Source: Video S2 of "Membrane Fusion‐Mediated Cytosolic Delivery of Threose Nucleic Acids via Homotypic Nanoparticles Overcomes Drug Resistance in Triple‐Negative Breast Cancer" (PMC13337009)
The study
The authors pack an antisense threose nucleic acid against AKT2 into poly-L-lysine particles, coat these with membrane taken from breast cancer cells, and test how the coated particles enter cultured cells and what they do there.

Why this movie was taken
It is part of a live FRET-based lipid mixing assay in MDA-MB-468 cells, without inhibitor. The particle coat, made from MDA-MB-468 membrane, carries DiO (donor, expected green); the plasma membrane of the live cells was stained with DiI (acceptor, expected red). This is described as the merged view; overlap of green and red looks yellow to orange. The colour key is not printed, and whether red here is directly excited DiI, FRET emission or both is not stated. Single panel, confocal, 63x objective. Recorded for 5 min, starting 55 min after particles were added; frame interval not given. Scale label reads 0 to 8 µm but may be cropped.

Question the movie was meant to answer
Where are the particle-coat dye and the cell-membrane dye relative to each other, and does this change during the recording?

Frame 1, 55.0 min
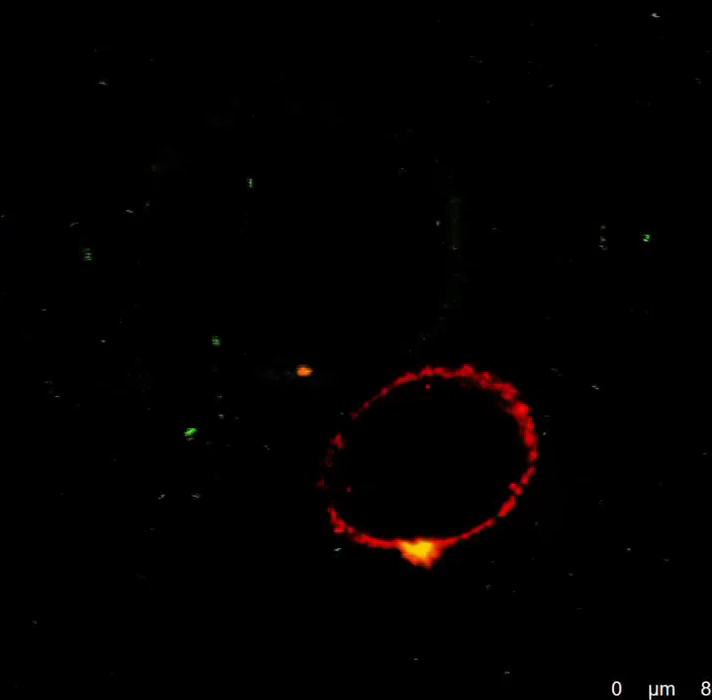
An MDA-MB-468 cell is meeting particles wrapped in membrane from its own cell line. The coat carries DiO and the living cell's plasma membrane carries DiI, two lipophilic dyes that diffuse within a bilayer. If coat and cell membrane fuse, their lipids mix, the dyes come within nanometres and DiO passes energy to DiI. If the cell instead engulfs intact particles, DiO should move inward in vesicles, possibly wrapped in DiI-labelled membrane.

At 55 min, the cell holds coat material at one site on its surface: both dyes overlap in a patch bulging outward from an otherwise DiI-dominated rim. The patch is several times wider than the isolated DiO specks away from the cell, so it is probably a cluster of particles, perhaps with folded membrane. DiO is not visible around the rest of the rim, so any lipid exchange has not visibly spread coat dye there. The interior shows no clear DiO, only a couple of tiny DiI puncta near the rim, which could be endocytic vesicles or membrane folds. A detached spot carrying both dyes could be a particle that acquired DiI or shed membrane. Overlap alone cannot separate docking from fusion, since confocal resolution is far coarser than FRET distance.

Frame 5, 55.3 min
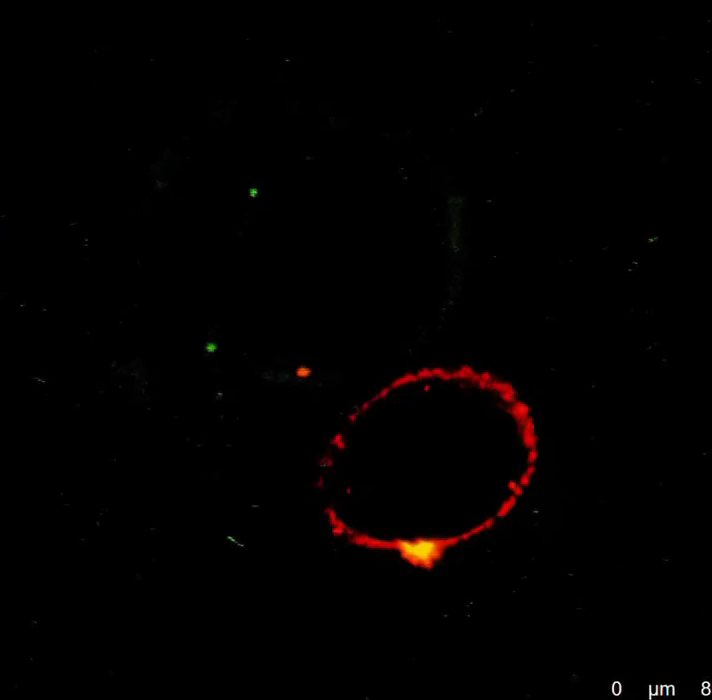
The cell holds its coat-rich patch in place: one image later it keeps its position, its width of about 3.4 µm and its DiO share, the rest of the rim stays DiI-dominated, and the two DiI puncta just inside the rim, neither of them by the patch, barely move. The gap between images is uncertain, but even ten to fifteen seconds would matter: phospholipid analogues in another cell type spread at roughly 0.3 to 0.4 µm²/s over long range (PMC12597221), enough to travel a few micrometres. The patch's persistence therefore suggests that most of its DiO is not mixing freely with the rim. It may still sit in docked or partly fused coats, though DiO leaking out could be diluted, or quenched by the abundant DiI.

Several isolated DiO specks shift, vanish or appear, as expected for particles diffusing through the thin focal plane. The spot with both dyes stays put, so it is probably anchored. It lies along a very faint, rounded outline that may be a poorly stained neighbouring cell, so "detached" may only mean detached from this cell. Its DiO share falls by about a third while the patch's does not, so detection as a whole has not changed; in so small an object a single step could be scanning flicker, dye loss or the start of energy transfer.

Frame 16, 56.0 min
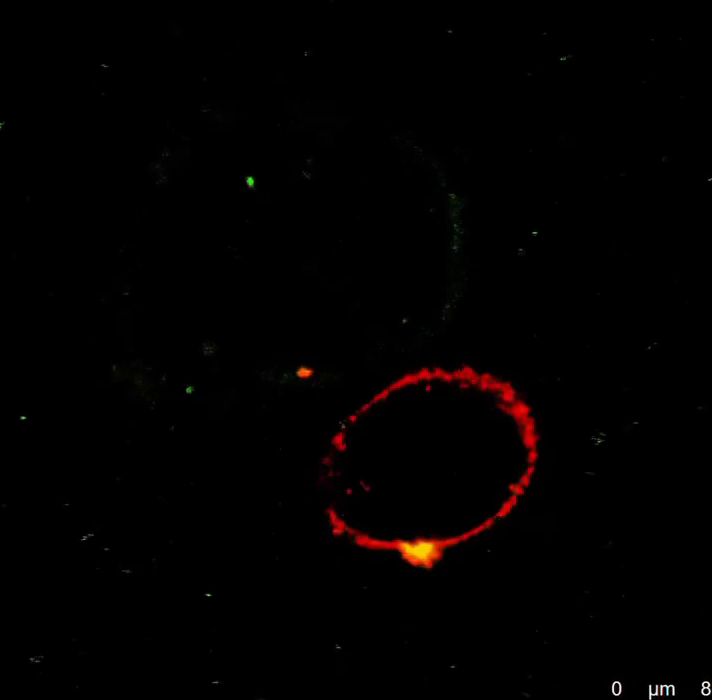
The cell keeps its coat material at the same surface site for another image: the patch carrying both dyes holds its place and nearly its exact shape, and no DiO becomes visible along the adjoining rim. This fits coat dye confined there, probably in docked or partly fused particles, and it shows no bulk uptake from the patch. It does not exclude a little coat dye spreading into the rim, where DiI could quench it.

Near the thinly stained flank, a faint short DiI streak joins the existing punctum just inside the rim. It could be an endocytic vesicle or tubule entering focus, but it carries no visible DiO, so it is not evidence of coat entry. The flank itself shows more DiI than at the start, so slightly more of its membrane may now lie in the focal plane.

The dual-dye spot remains anchored. One DiO speck within the faint neighbouring outline has moved only about a micrometre; if it is the same particle, it is probably bound or internalised, since a free one would likely have diffused away. The neighbour's own edge is a little brighter.

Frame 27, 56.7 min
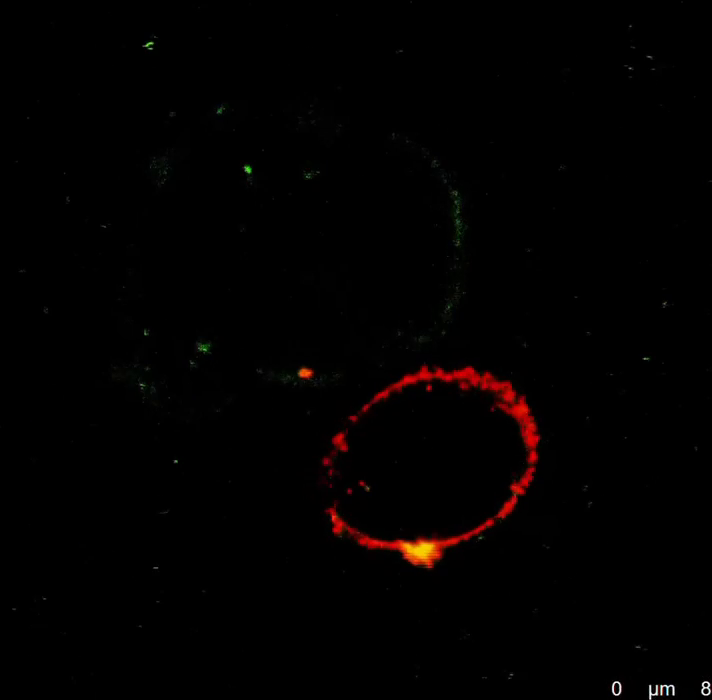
The cell still holds its coat material at the one surface site: in the next image the patch keeps its position, width and mix of DiO and DiI, and the neighbouring rim gains no continuous DiO. Fine striping along the patch edge fits slight jitter during line scanning, not remodelling.

Near the thinly stained flank, the short DiI streak now looks like a punctum with a minute, weak DiO-like speck at its inner end. This could be coat material in or beside an endocytic vesicle, but similar specks come and go elsewhere (one at the upper flank has disappeared), so a single image does not establish entry.

The faint neighbour shows more DiO-like signal, along one edge and at a few spots where weaker signal already lay. Free specks in the medium have not brightened, so a general rise in detection does not explain this. The placement suggests cell-associated particles, perhaps with some coat dye in its membrane, but a small focus shift or autofluorescence could also contribute. Its brightest DiO speck has moved by roughly a micrometre, consistent with a loosely tethered or internalised particle.

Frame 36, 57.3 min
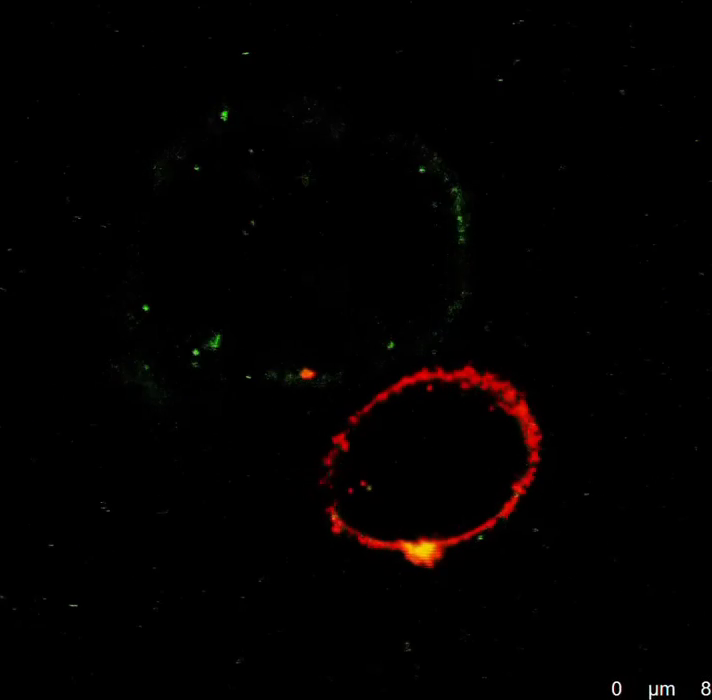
The cell still keeps its coat material at the same surface site: the patch with both dyes is almost unchanged, and the rim on either side gains no continuous DiO. Dye confined in docked or partly fused coats remains the simplest reading of the patch. The bare-looking rim cannot by itself rule out mixing, because DiO diluted among abundant DiI would pass on its energy and look dark.

Near the thinly stained flank, the weak DiO-like speck is again beside the inner DiI punctum. Its persistence makes passing noise less likely and coat material next to or within an endocytic vesicle more plausible, although no inward movement has been seen. Another DiO speck has stayed just outside the rim beyond the patch and is brighter, probably a tethered particle.

The neighbour keeps its DiO-like edge signal in the same place, now brighter and slightly more beaded, which fits surface-bound particles better than a momentary focus shift. DiO specks in and around its outline have changed, with the former brightest one gone and others appearing, so some are probably particles moving through the focal plane, and new uptake cannot be told from this.

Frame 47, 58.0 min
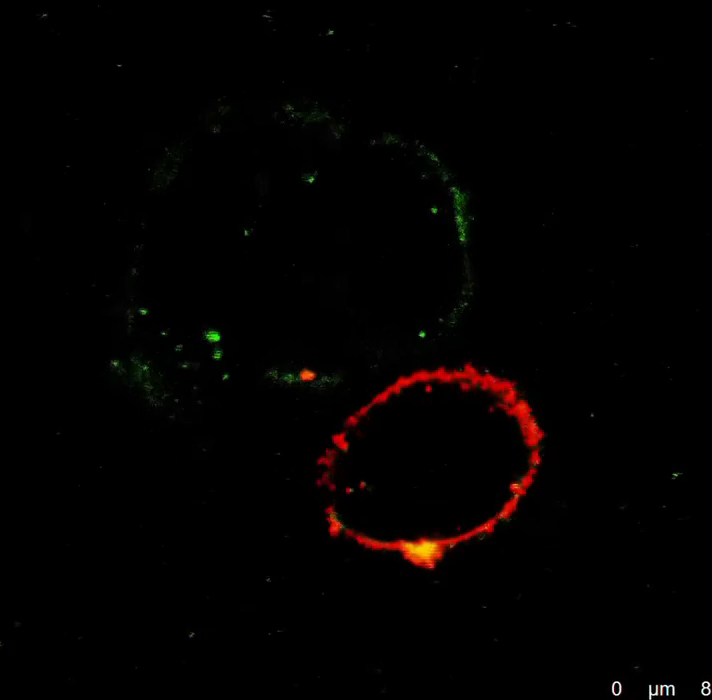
The cell begins to show coat dye away from its main deposit. A few small DiO specks now mark the lower rim on both sides of the patch, without joining into a band, while the patch itself stays in place. A site on the flank opposite the thin one carries both dyes: it is a DiI-rich knob projecting inward from the rim since the start, and DiO now lies on its inner end, where only a faint speck was visible before. Coat material may be collecting in a membrane fold or forming vesicle there, though this needs to persist. The weak DiO beside the inner punctum has faded, and a trace now lies beside the outer one, so the case for coat material in a vesicle at the thin flank is weaker.

The neighbour shows DiO-like signal along more of its outline, including around the anchored dual-dye spot, which supports that spot belonging to this cell. Several stretches brighten together while free specks do not, so a general detection change is unlikely; particle binding, coat dye in its membrane and a slight focus change remain possible. Larger, brighter DiO spots gather near its edge on the side away from the DiI-rich cell; their striping suggests movement during scanning, probably of tethered or internalised particles.

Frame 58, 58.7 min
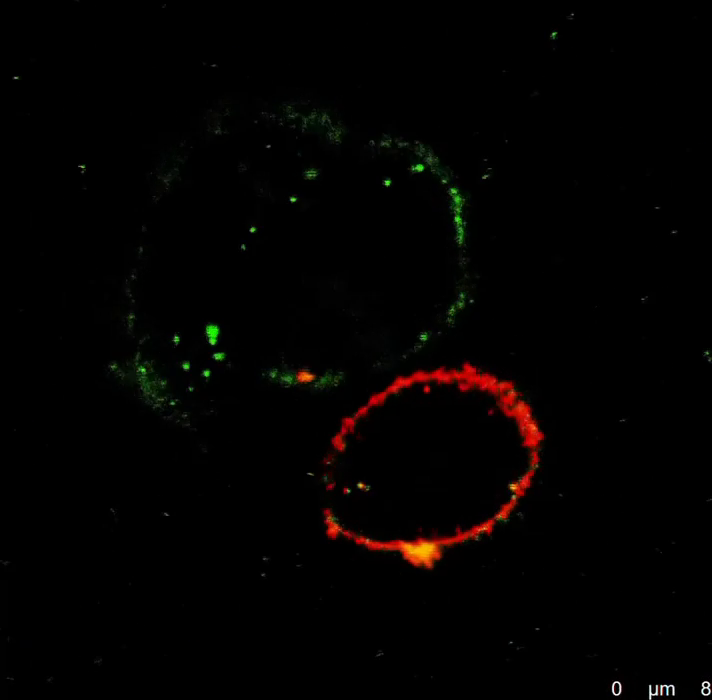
The cell now shows coat dye at both puncta inside its thin flank: the inner one carries clear DiO with DiI, and the outer one keeps its DiO trace. Repeated DiO beside these puncta restores some of the case, weakened in the last note, for coat material in or against endocytic vesicles. The puncta have not moved inward, though, and the flank's DiI has dimmed, so a small focus shift may have exposed the dye.

The inward knob on the opposite flank keeps both dyes for a second image and gains DiO, favouring attached or enclosed coat material over a passing particle. More DiO specks dot the rim, still separate from each other. The main patch stays put but its DiO has dipped by about a tenth with little change in DiI. Donor loss through FRET would do this, but so would bleaching or coat material leaving the plane; the neighbour's anchored spot goes slightly the other way, so the dip is local.

The neighbour holds more and brighter DiO spots within its outline, many without visible DiI. They are probably internalised or surface-bound particles; focus could contribute to their increase.

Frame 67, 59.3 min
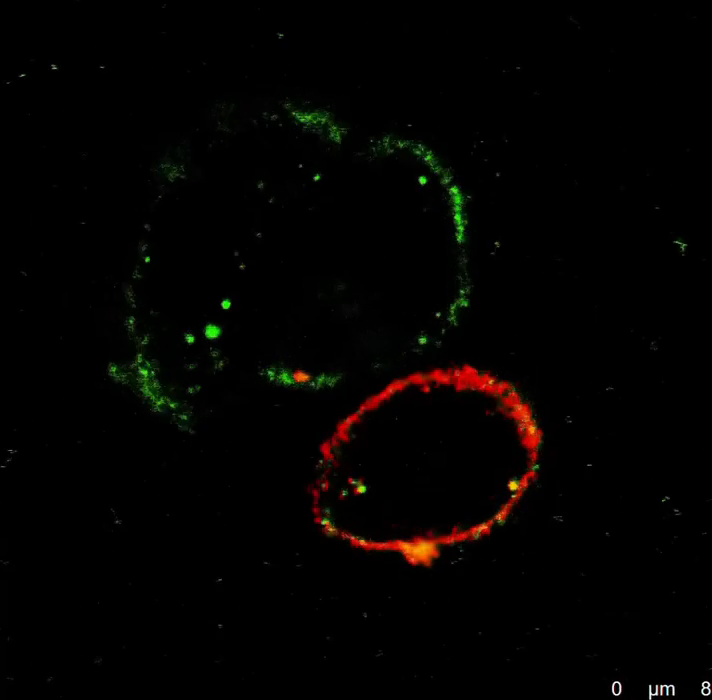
The cell shows its clearest coat signal yet inside the thin flank: the inner punctum is now DiO-bright, with small DiI pieces beside it. The flank's DiI has returned, so dimming there no longer explains the DiO, and coat material in or against an endocytic compartment becomes more plausible. The wider gap to the rim reflects the rim appearing about half a micrometre farther out, not inward transport. Strong DiO beside separate DiI suggests coat dye not fully mixed with cell membrane.

The opposite-flank site keeps both dyes for a third image, now as a rounder, DiO-richer body on the inner side of the rim, as expected for attached or just-internalised coat material. DiO specks multiply along the rim, probably docked particles or coat membrane joining it, but no continuous band has formed. The main patch loses about a quarter of its DiO, and its DiI falls less. The neighbour's anchored spot does not become redder, so this is local. Energy transfer should lower DiO while raising DiI emission, so loss or spreading of coat dye, bleaching, or the deposit partly leaving the plane fits at least as well, although saturated DiI makes this uncertain.

The neighbour's edge DiO strengthens in place. Its largest internal spot stays put while smaller ones change, so it is probably a held cluster or a loaded endosome.

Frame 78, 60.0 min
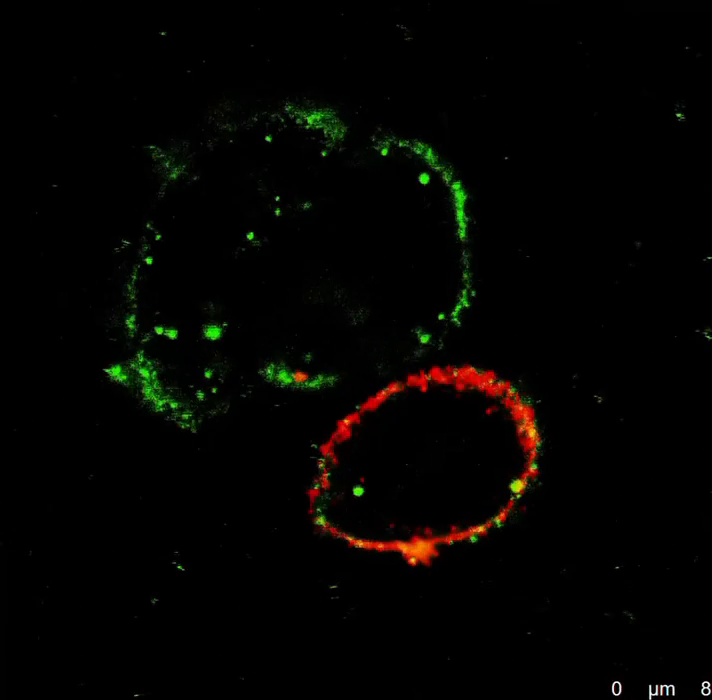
The cell now has a round, DiO-bright body about 1.2 µm across inside its thin flank, with weak DiI in it and one small DiI punctum close by. This is probably coat material in an endocytic compartment holding little visible cell-membrane dye, although the loss of the other DiI pieces in one image could be focus or motion. The opposite-flank body persists, about 1.6 µm across and richer in DiO, which fits particle accumulation more than increasing energy transfer.

The main patch stays anchored, with a more ragged edge, and its DiO declines again to about half of its first value. DiO specks now dot much of the rim, the largest change there so far, yet without a continuous band. Particles docking, coat membrane joining the cell's own, or a focus change bringing bound particles into view could each produce this. Dispersed DiO would be quenched by abundant DiI, so limited mixing between the specks is also possible.

The neighbour's edge DiO is more continuous and its internal spots more numerous; the largest stays put while smaller ones rearrange. With little visible DiI to quench it, coat dye would show more readily there, bound, internalised or mixed into its membrane. Free specks in the medium have not brightened, so the neighbour's rise is not simply higher detection.

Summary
MDA-MB-468 cells meet particles wrapped in membrane from their own line. Fusion should mix coat DiO with plasma-membrane DiI; endocytosis should carry DiO inward in vesicles. Throughout, the DiI-rich cell keeps one surface deposit, about 3.4 µm wide, containing both dyes; it stays anchored, and by 60.0 min its DiO has fallen to about half. From 58.0 min DiO collects at an inward DiI-rich knob on the rim, which becomes a round dual-dye body. Inside the thin flank, intermittent DiO specks (from 56.7 min) give way to a DiO-bright body by 59.3–60.0 min, probably coat material in an endocytic compartment, though no crossing was seen. Separate DiO specks dot the rim from 58.0 min and spread over much of it by 60.0 min. A DiI-poor neighbour, barely visible at first, gains about 18 times more displayed DiO along its edge and in internal spots. Free specks do not brighten, so a general detection change is unlikely, but focus drift may contribute.

Timing is uncertain. The record holds nine distinct images, which match the last nine of 23 in the companion FRET view of the same cells. If those 23 span five minutes, images lie about 14 s apart and these changes took under two minutes.

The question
Partly. At first the dyes overlap mainly at the DiI-rich cell's deposit and the neighbour's anchored spot; most of the rim has DiI alone. By the end the cell has many DiO sites on and just inside its rim, some with DiI and some largely without, and the neighbour's DiO lies mostly apart from visible DiI. The merged view shows colocalisation, not fusion. The companion FRET view adds that signal is present at the deposit, becomes beaded around the rim, and reaches the internal bodies. It is absent from the DiO-bright neighbour's outline, so DiO leakage alone does not make it. This supports close dye contact on the rim, but bleed-through where both dyes are bright, docking and dye transfer without fusion remain possible. The deposit's FRET-positive area shrinks late as its DiO falls, so that fall is not good evidence for rising transfer. The cholesterol-depleted companion shows little FRET and no broad DiO rise, but it is another field at lower magnification without such a coat deposit. Cholesterol depletion also impairs endocytosis, so it cannot isolate fusion.

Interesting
First, the two cells differ: DiO appears more readily where DiI is scarce. FRET may hide DiO in the DiI-rich membrane, or the cells may differ in uptake, staining or membrane integrity. DiI-poor cells also occur in the cholesterol-depleted field, so uneven staining is not peculiar to this neighbour. Confidence is high in the difference, low in its cause. Acceptor photobleaching, donor lifetime imaging and a viability dye would separate these.

Second, the deposit stays put although lipids normally diffuse micrometres within seconds to tens of seconds. It could be a docked cluster, a hemifused site or coat held in folded membrane. Confidence is high in its persistence, low in its structure. FRAP of each dye, an actin marker and electron microscopy could test this.

Third, coat dye reaches round bodies just inside the rim, and these too are FRET-positive in the companion view, so endocytosis and close dye contact may occur together; FRET signal need not mean that endocytosis was bypassed. Several bodies in the neighbour show little DiI. They may have entered before DiI staining, or sorted or lost the dye. Confidence is moderate that they are inside. Z-stacks, Rab5 and LAMP1 markers, reversed staining order and endocytosis inhibitors would help.

